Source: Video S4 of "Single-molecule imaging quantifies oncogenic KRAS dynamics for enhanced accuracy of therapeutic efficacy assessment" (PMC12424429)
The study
The authors use single-molecule fluorescence imaging in living SW48 human colorectal cancer cells to follow KRAS, its oncogenic mutants, and its signalling partners SOS1 (upstream) and BRAF (downstream), before and after EGF, and with targeted drugs.

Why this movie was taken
It is the BRAF example in the part on KRAS partners. Cells express BRAF fused to the fluorescent protein tdStayGold, were serum-starved for 1 h and then given 10 nM EGF. Imaging is by total internal reflection fluorescence microscopy at 37°C, which lights only a thin layer at the basal plasma membrane facing the coverslip. Bright spots on the grey image are single tdStayGold-BRAF molecules; the hazy signal is not identified. Single panel, after a title card. Recorded at video rate (33 ms per frame, about 10 s) and replayed in real time; the matching figure panel is from 3.5 min after EGF, probably the same time as here. No clock is printed. Scale bar 5 µm.

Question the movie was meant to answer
After EGF, how do individual BRAF molecules behave at the plasma membrane, in their number, movement and time spent there?

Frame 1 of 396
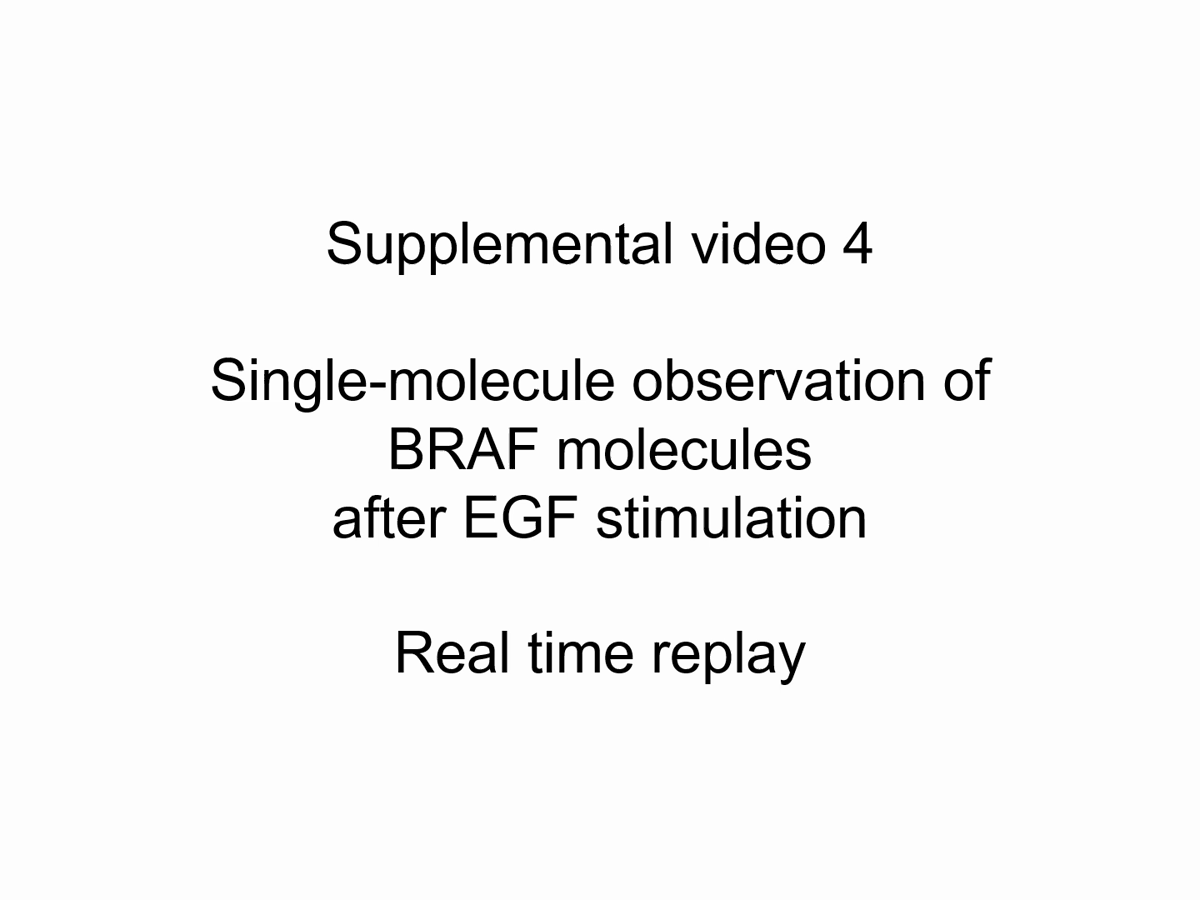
BRAF is the kinase that carries the EGF signal from KRAS at the plasma membrane into the MEK-ERK cascade. From other work, resting BRAF sits mostly in the cytosol, folded into an autoinhibited complex with MEK and a 14-3-3 dimer. EGF activates its receptor, which recruits Grb2 and SOS1, and SOS1 loads KRAS with GTP. KRAS-GTP then captures BRAF through its RAS-binding domain, while the neighbouring cysteine-rich domain contacts membrane lipid. This opens BRAF so that it can dimerise and phosphorylate MEK.

The experiment probes that capture step in SW48 cells, where serum starvation should have lowered background signalling before EGF. A tdStayGold-BRAF held at the basal membrane moves slowly enough to register as a spot, whereas a free cytosolic one should blur into haze. A spot's appearance should therefore report recruitment, its path the mobility of BRAF with its membrane partners, and its loss release. StayGold's photostability makes bleaching a lesser, though not excluded, cause of loss.

No cell is visible yet: the title card states only that BRAF is observed after EGF, in real time. The cells have probably been stimulated for about 3.5 min, so the movie should sample ongoing exchange at the membrane rather than the onset of the response.

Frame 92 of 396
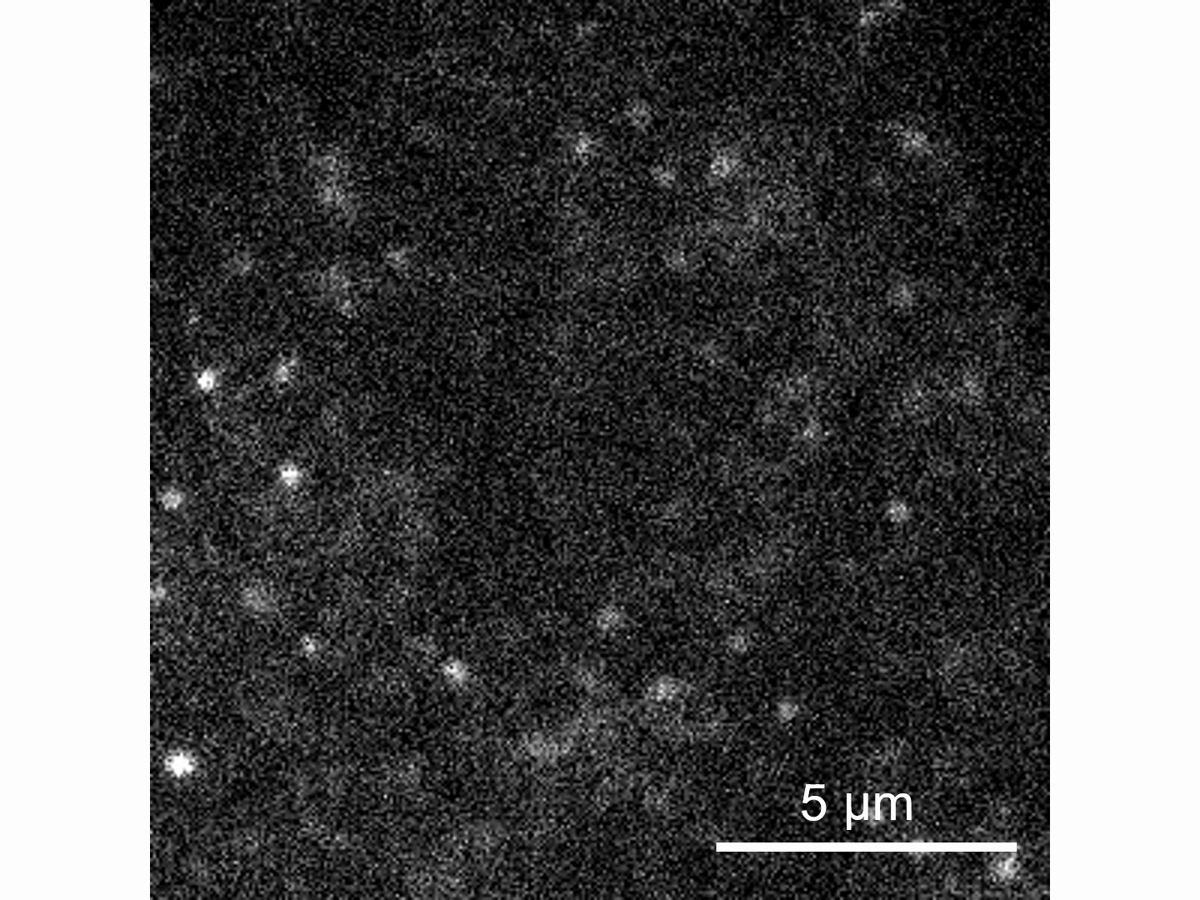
BRAF now occupies the basal membrane as sparse, separate molecules, consistent with KRAS-GTP capturing a small share of the cell's pool at any one moment. Roughly 20 to 30 spots stand out across about 15 × 15 µm, or around 0.1 per µm². With no pre-EGF view, this frame cannot show how many of them EGF recruited.

The molecules probably differ in mobility: some give compact, bright spots, while others look dim and spread out, as expected if they diffuse a few tenths of a micrometre during one 33 ms exposure. Slower ones may be held by extra lipid contacts, dimerisation or larger signalling assemblies. Brightness alone does not identify BRAF dimers, because each tdStayGold tag carries two fluorophores and distance from the coverslip also matters.

The patchy haze could include cytosolic BRAF passing near the membrane. Spots are fewer in the middle of the field, perhaps where membrane contact is looser. Movement and dwell time need later frames.

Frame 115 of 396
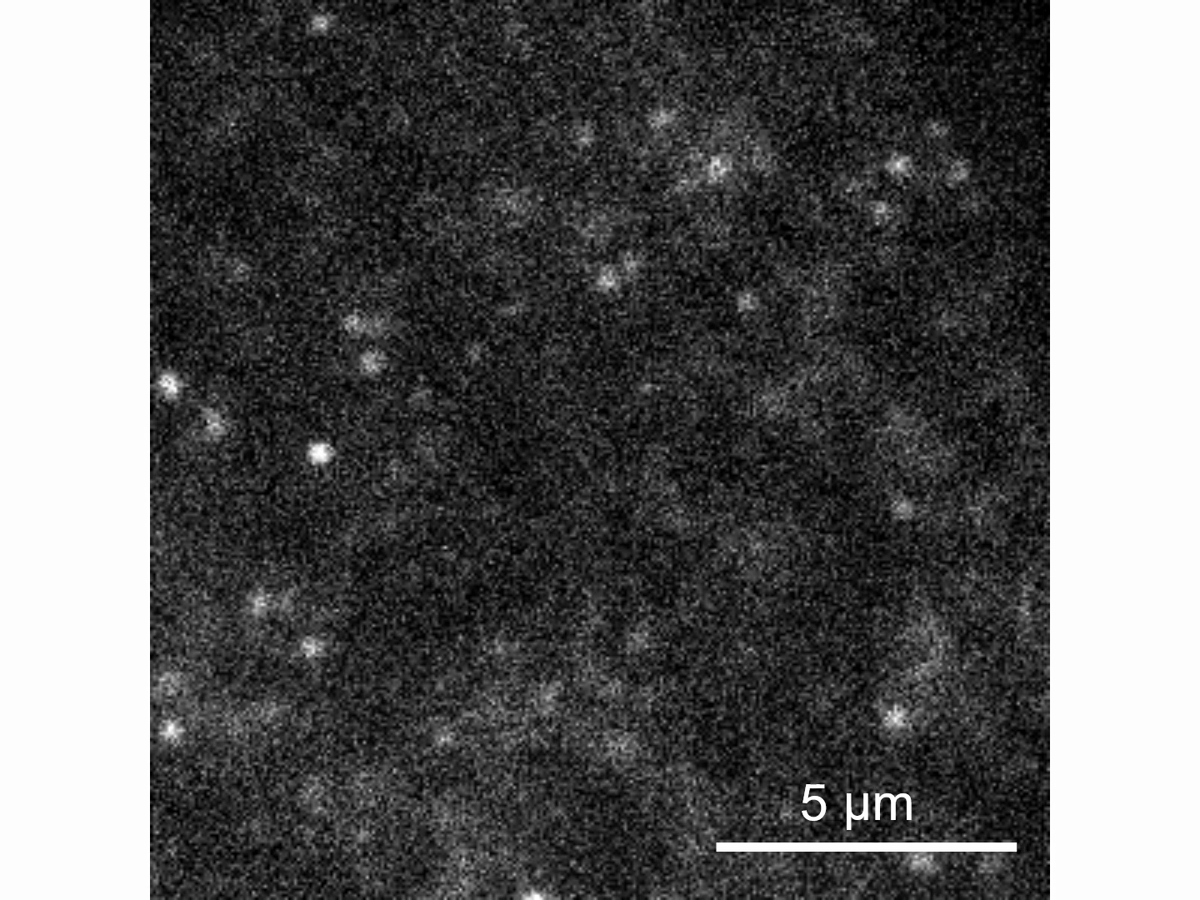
BRAF is exchanging at the basal membrane while its overall density stays at roughly 20 to 30 molecules, as expected if capture and release are nearly balanced over this interval of about 0.8 s. At the lower left, one bright BRAF appears partway through and is gone by the end, so its visible stay was under about 0.4 s; release into the cytosol is likely, though bleaching or a quick move away could look the same.

Its neighbours behave differently, which supports the mixed mobility suggested earlier. One BRAF barely moves throughout, one drifts about 1 µm while dimming, and another stays within roughly 1 µm and ends brighter. KRAS-GTP diffusing in the membrane probably carries the mobile ones, while lipid contacts or a larger assembly may hold the still one. The brightening could be a second BRAF joining, perhaps as a dimer, or simply less motion blur. The middle of the field remains sparser.

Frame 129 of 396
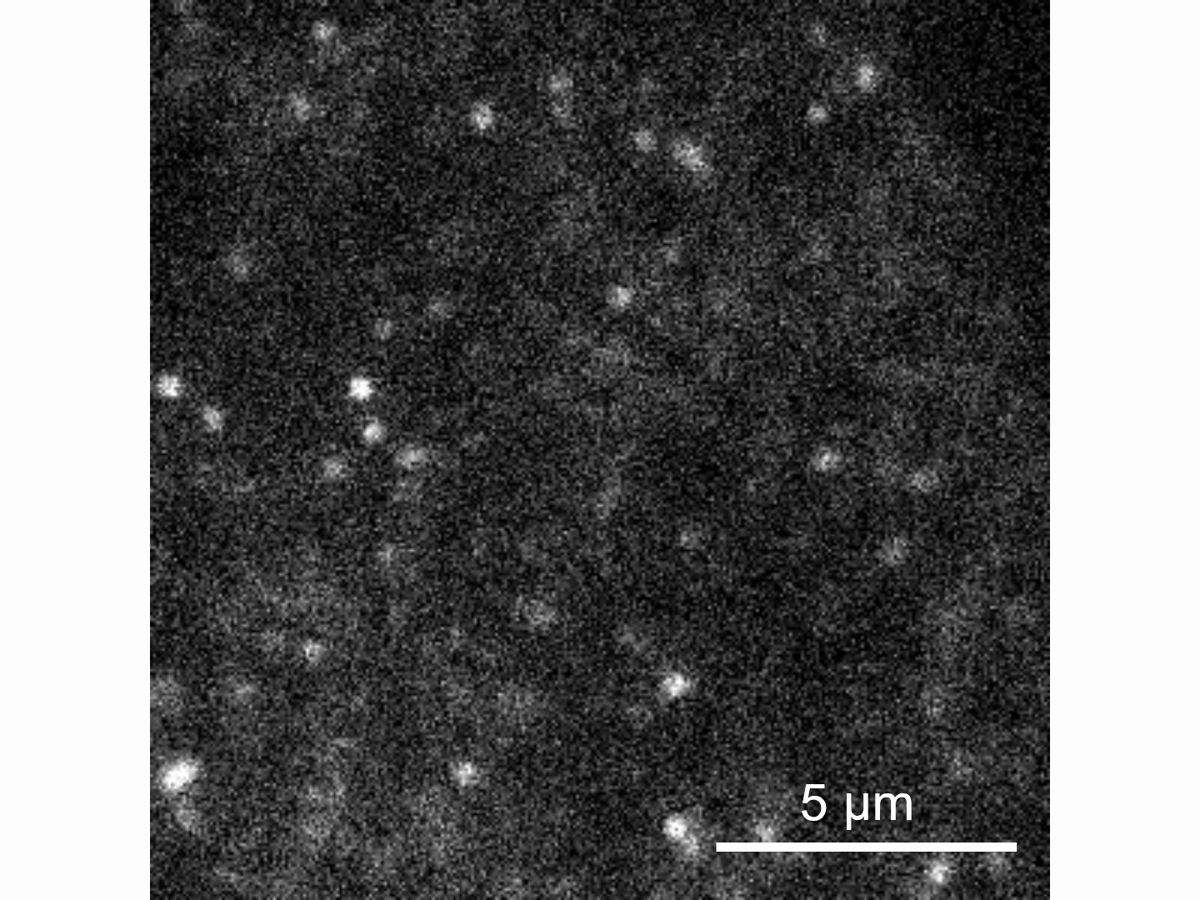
BRAF exchange continues, and over about 0.46 s the density stays near the earlier level even though individual molecules change. One BRAF at lower left holds its position throughout, as does a brighter one at the left edge, which suggests anchoring beyond a single freely diffusing KRAS. Another, below the centre, arrives midway and keeps its place despite flickering, while one on the left is visible for only about 0.1 s.

Two BRAF spots near the lower left edge, about 0.7 µm apart when the second appears, merge within roughly 0.2 s into one brighter, elongated signal. KRAS-bound BRAFs meeting this way could dimerise, the step that activates RAF kinases, but the spots could also simply lie too close to resolve.

A bright, nearly immobile BRAF on the left does the reverse: it dims sharply and only a faint spot remains nearby. Loss of a partner, bleaching of one fluorophore, or replacement by a new arrival could each explain this.

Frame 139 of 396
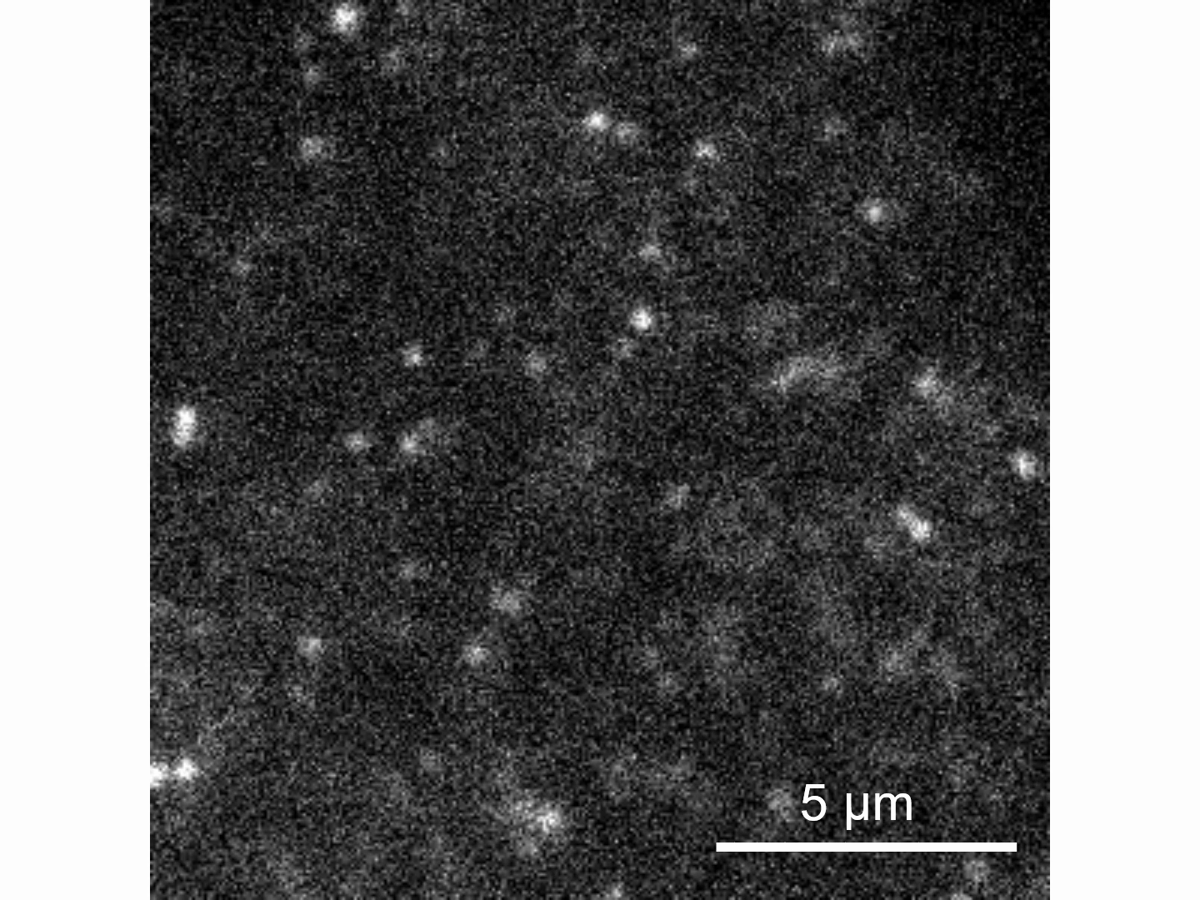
BRAF molecules at the basal membrane keep meeting and parting over about 0.33 s, while their density changes little. The lower-left pair that had merged resolves again within about 0.07 s into two spots roughly 0.4 µm apart, and one holds its place. This favours a chance crossing or brief contact over the stable dimer I suggested as possible. Two BRAFs at the left edge do the opposite, closing from about 0.9 µm into one elongated signal, so the same caution applies.

The BRAF below the centre drops abruptly in brightness, yet a faint one stays at that site. Bleaching of one of its two fluorophores, or loss of a BRAF partner, fits better than complete release. A still BRAF beneath it fades and is gone by the end.

Mobility may also change within one stay: a central BRAF sits still for about 0.17 s, then drifts about 0.5 µm and brightens. It perhaps loosens from an anchor while still bound to KRAS.

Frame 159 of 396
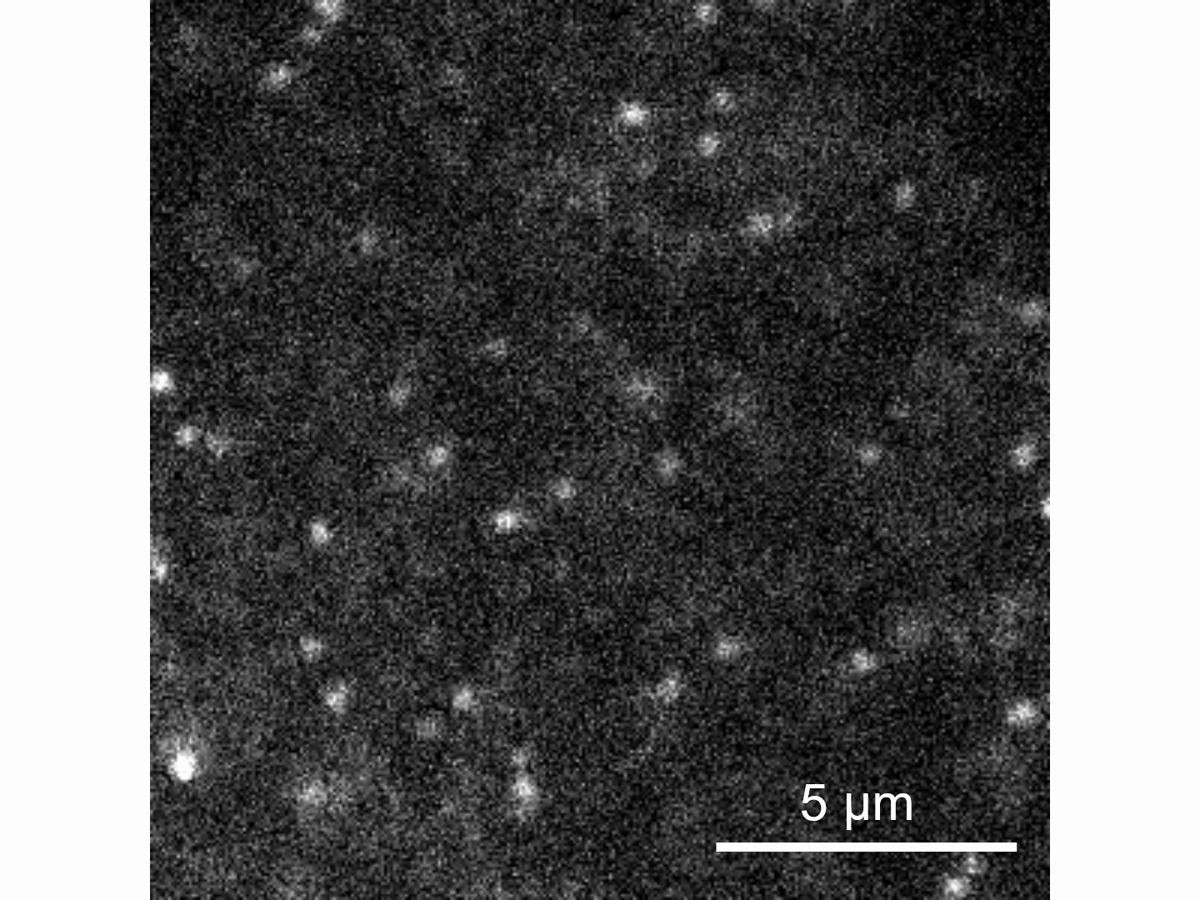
BRAF recruitment and loss stay roughly balanced over about 0.66 s, but the BRAFs meeting at the left edge part again. One holds its place while the other ends about 1 µm away, again favouring brief encounters over a lasting dimer.

A still BRAF at lower left remains throughout. It has kept the same site, within about 0.1 µm and at nearly constant brightness, since the first view of the membrane, so its stay is already about 2.2 s. Such firm holding suggests more than KRAS alone, although a molecule stuck to the glass would look the same. The bright signals at the centre and right, by contrast, are gone or reduced to a faint spot within about 0.1 s. Toward the upper right, one BRAF pauses for roughly 0.23 s, then shifts about 0.5 µm and dims, again suggesting transient anchoring followed by movement with KRAS.

Near the lower centre, a BRAF fades almost completely and recovers in place about 0.13 s later. Permanent bleaching alone cannot explain that, so fluorophore blinking, a shift in depth or a replacement BRAF is likely. Several BRAFs now occupy the middle, so its earlier sparseness was probably chance rather than a lasting lack of membrane contact.

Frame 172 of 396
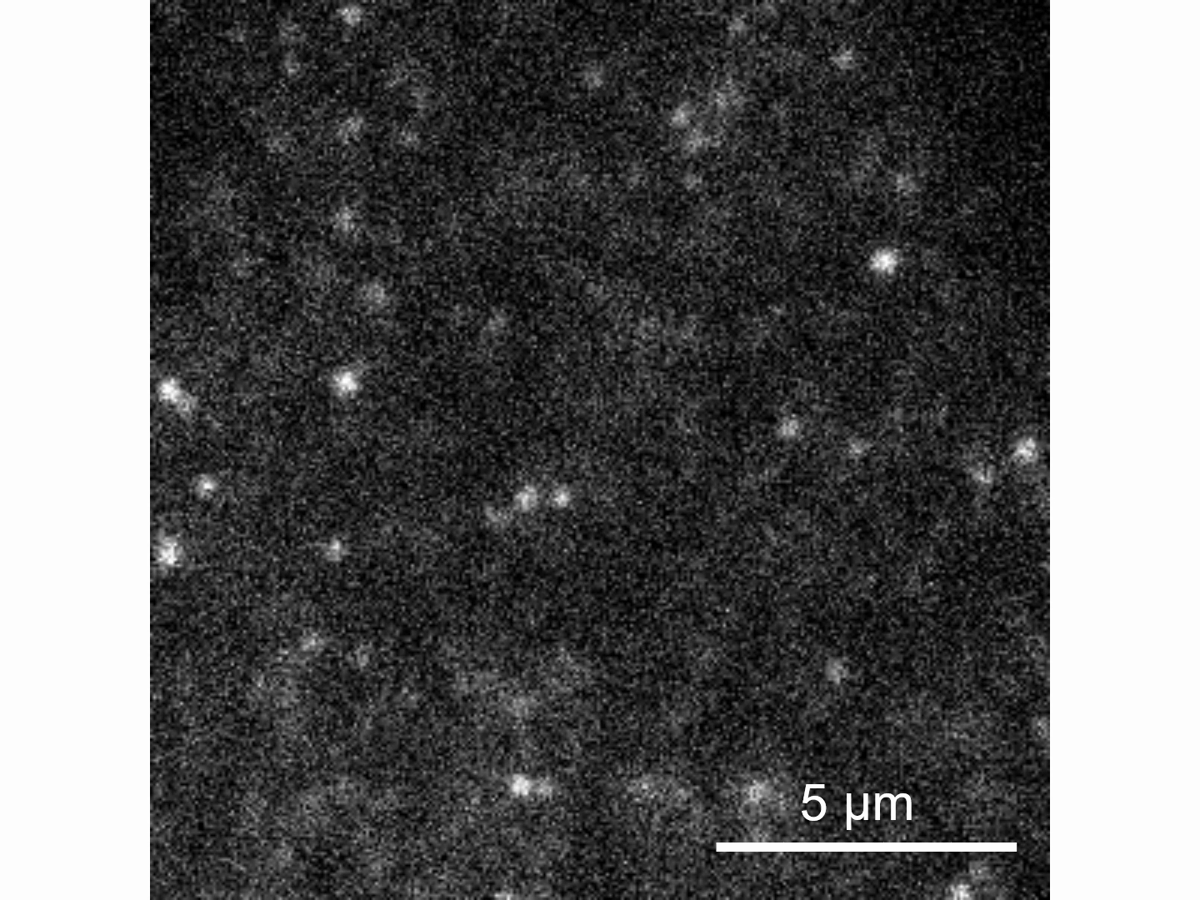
BRAF recruitment and loss remain roughly balanced over about 0.43 s, but some molecules stay at the membrane while many others turn over. The still BRAF at lower left again holds its place throughout with little change in brightness, and has now been there for about 2.6 s, far longer than most stays here. A brighter BRAF nearer the lower-left edge is lost between two consecutive frames at the end, as expected for release or bleaching of one molecule.

Near the centre, one BRAF barely moves while its neighbour shifts beside it, from about 1 µm to 0.6 µm away, without merging. Proximity therefore need not mean dimerisation.

At the lower centre, BRAF signal brightens into a close pair, nearly vanishes, then is back at the same site within about 0.07 s. That recurrence could reflect a small KRAS-rich patch rebinding BRAF, but blinking or a change in depth fits too.

Toward the upper right, a brightening BRAF is lost as another appears about 1.8 µm away within 0.1 s. That is too far for typical KRAS-bound diffusion, so this is probably release and a separate capture.

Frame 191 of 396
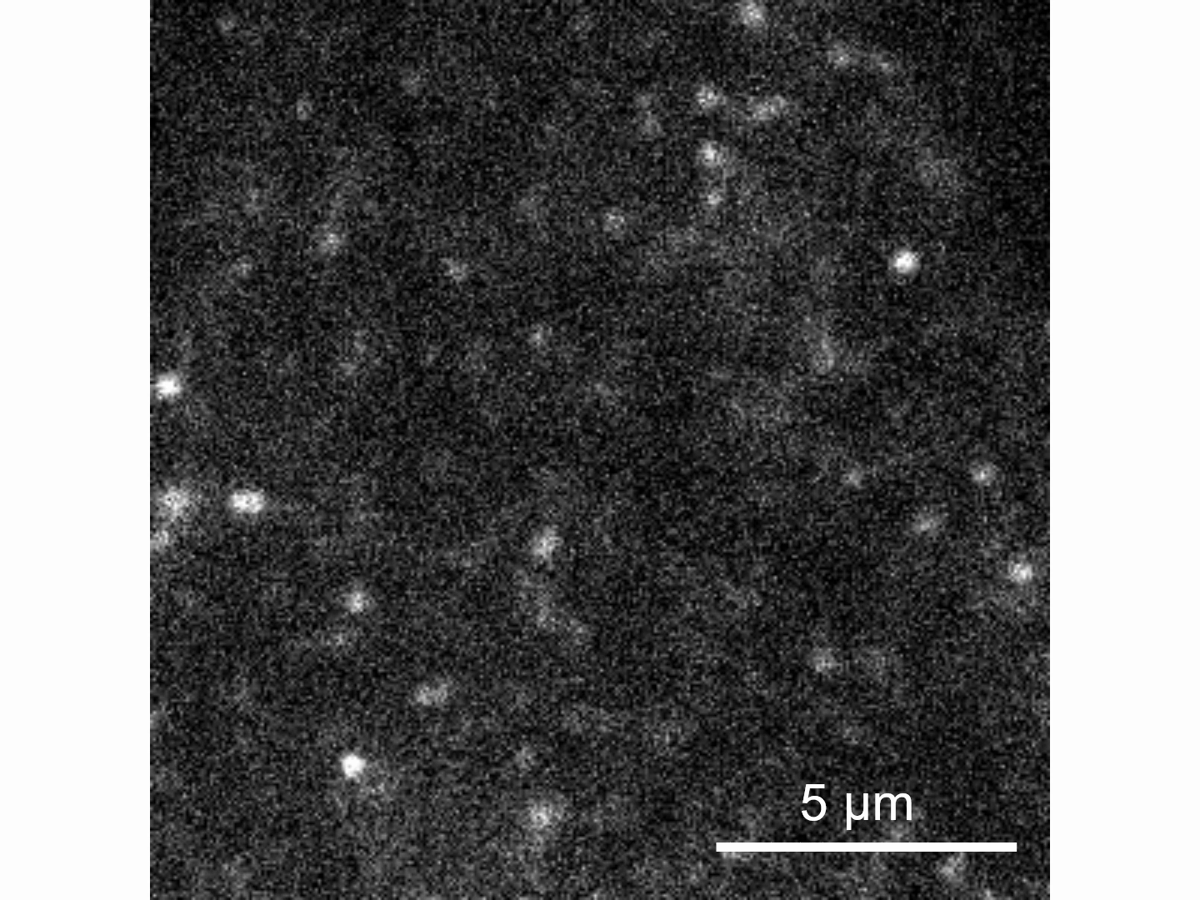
BRAF stays at the membrane span a wide range over this 0.63 s, while capture still roughly offsets loss. The still BRAF at lower left goes dark for two frames, about 0.07 s, then returns to the same place within about 0.1 µm and dims again near the end. Blinking or a brief lift out of the illuminated layer explains this more simply than release and exact recapture. A second lower-left BRAF arrives within the first 0.1 s and remains confined to roughly 0.4 µm as it dims. The central pair, by contrast, is lost within about 0.1 s.

On the left, a newly captured BRAF holds still for about 0.4 s, brightens, then lengthens into a double-lobed signal, as if a second BRAF has come alongside. Dimerisation is possible, but earlier pairs separated.

Toward the upper right, a bright BRAF fades in place and disappears; after about 0.1 s or more, another appears 0.35 µm away. This could be release and recapture nearby or fluorophore blinking. BRAF signal also returns briefly at the lower-centre site, modestly supporting a local patch that favours rebinding.

